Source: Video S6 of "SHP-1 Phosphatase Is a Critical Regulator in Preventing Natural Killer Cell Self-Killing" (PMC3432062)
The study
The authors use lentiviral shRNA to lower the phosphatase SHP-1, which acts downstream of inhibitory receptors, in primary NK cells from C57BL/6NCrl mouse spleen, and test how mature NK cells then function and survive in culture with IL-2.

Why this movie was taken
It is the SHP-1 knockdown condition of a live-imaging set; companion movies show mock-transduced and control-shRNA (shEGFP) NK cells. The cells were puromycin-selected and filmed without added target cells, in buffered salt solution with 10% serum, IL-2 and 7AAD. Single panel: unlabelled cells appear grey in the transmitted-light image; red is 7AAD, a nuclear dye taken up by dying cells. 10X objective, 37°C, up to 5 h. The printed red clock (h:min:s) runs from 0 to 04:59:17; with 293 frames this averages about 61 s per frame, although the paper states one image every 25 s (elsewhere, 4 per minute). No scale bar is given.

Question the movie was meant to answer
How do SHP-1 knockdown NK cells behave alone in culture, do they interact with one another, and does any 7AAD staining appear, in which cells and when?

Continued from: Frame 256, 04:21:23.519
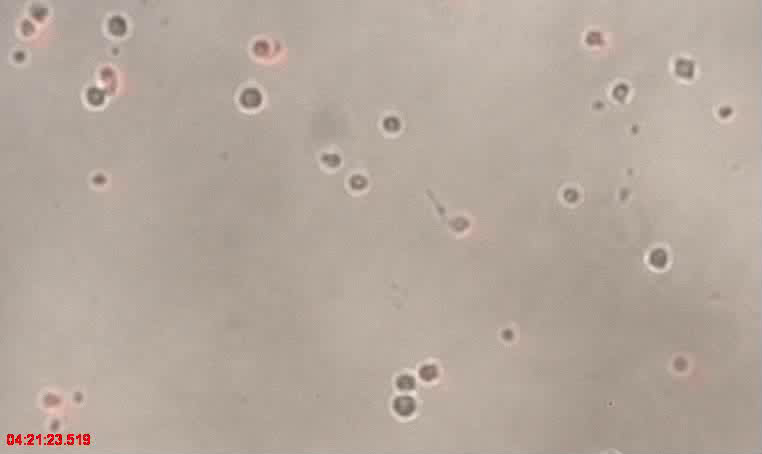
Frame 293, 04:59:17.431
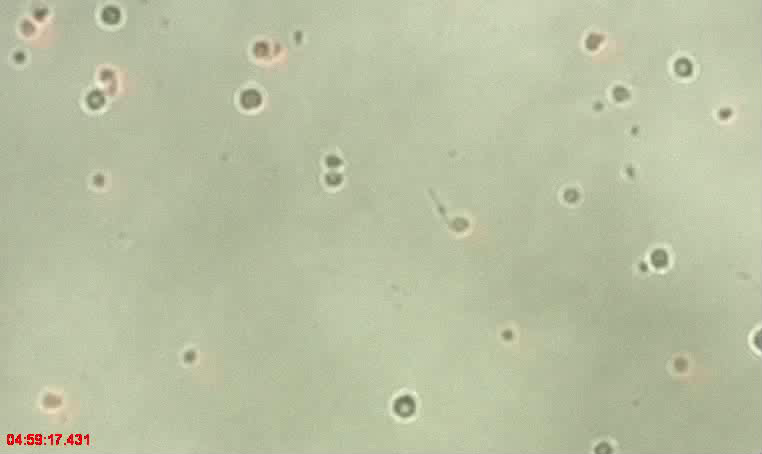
The SHP-1 knockdown cells make a few lasting contacts in these last 38 minutes, and no further resident cell clearly takes up 7AAD. The two central cells that had parted rejoin by about 4:32 and stay pressed together, dye-free, to the end; that is adhesion without visible killing so far. The star-shaped cell finally rounds up at about 4:23, dye-free, after more than four hours spread, so its flat form was never a sign of death. In the lower centre the 7AAD-positive member of the trio disappears at about 4:45 and the small dye-free one later, leaving only the large cell. The third victim's companion and the right-hand blast stay intact. The condensed lower-central cell and the one near the right edge keep faint dye, supporting their deaths. The dye spot beside a small dark body at the lower left appears only in the last frame and fits drifting debris.

Over five hours, about twelve resident cells died or probably died; ten of the bodies are still in view. At least three were touching a sister cell when they leaked or collapsed, others died alone, and most contacts were harmless. Fratricide is plausible but occasional; linking it to SHP-1 loss requires the control movies.

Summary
NK cells crawl, touch neighbours and weigh activating against inhibitory signals. In other work, SHP-1 carries the inhibitory arm by dephosphorylating proteins such as VAV1 (PMC8903836). Here, SHP-1 knockdown cells had only one another to meet.

About 40 mostly intact cells were present at 0:00, many ruffled or tapered. For the first hours they searched, reshaped and made short, reversible contacts. The first resident cell took up 7AAD at about four minutes, while touching a sister cell, though it was already pale. A lone cell followed by about 1:17. A large blast, held by a small sister cell for some 45 minutes, blebbed, recovered, leaked faintly by 1:18 and collapsed at about 1:52. Four more cells died between about 2:30 and 3:15, and five more condensed or took up dye by 4:10. In all, about twelve resident cells died or probably died, ten of them still visible at 4:59. Only about a dozen clearly intact cells remained, mostly round, because many others had left the field.

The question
Partly answered. The knockdown cells clearly interact, repeatedly and mostly harmlessly; one sister cell sat on another for almost forty minutes with both dye-free. 7AAD appears in resident cells from four minutes onward. Contact preceded or accompanied the first death, the blast's and one in the upper-left corner (2:38), and perhaps one or two others, so fratricide is plausible. At least five cells condensed with no cell attached, and there is no granule or caspase marker.

The control movies make SHP-1 loss hard to credit with every death. In the shEGFP movie, about six or seven cells also become 7AAD-positive, the first only after about two and a half hours; one is a blast that collapses at about 4:05 after long contact with a sister cell. Contacts are visible there too. Deaths are therefore earlier and about twice as many here, but from one field each. The mock movie shows no dye even on fragments, so its dye channel may not be comparable.

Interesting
1. The blast's death took well over an hour: long contact, about 17 minutes of blebbing, apparent recovery, faint leakage before it met its last neighbour, then sudden collapse. Repaired sublethal damage that later failed would fit; in killer T cells, sublethal hits on tumour cells add up if they come within about 50 minutes (PMC8410835). Its early partner also blebbed and later died, so damage might be mutual. Confidence is low, from one pair and faint dye. Test with a calcium reporter, caspase-3/7 reporter and perforin-deficient cells.

2. Death follows two sequences. The first victim and the blast took up dye while still large; most others shrank or paled minutes before dye appeared, usually alone. This could separate pore injury from apoptosis. The order is fairly clear in several cells; its cause is a guess. Test as above, with LAMP-1 exposure to mark degranulation.

3. The cell beside the dead blast stayed there, dye-free, for about three and a half hours, and visitors to corpses left unharmed. In other work, IL-2-activated NK cells stay attached to targets for nearly two hours on average (PMC3945532), and ordered membrane lipids partly protect them from perforin (PMC8330931). Long contact may thus be ordinary adhesion. Persistence is secure. Test by comparing dwell times in control cells.

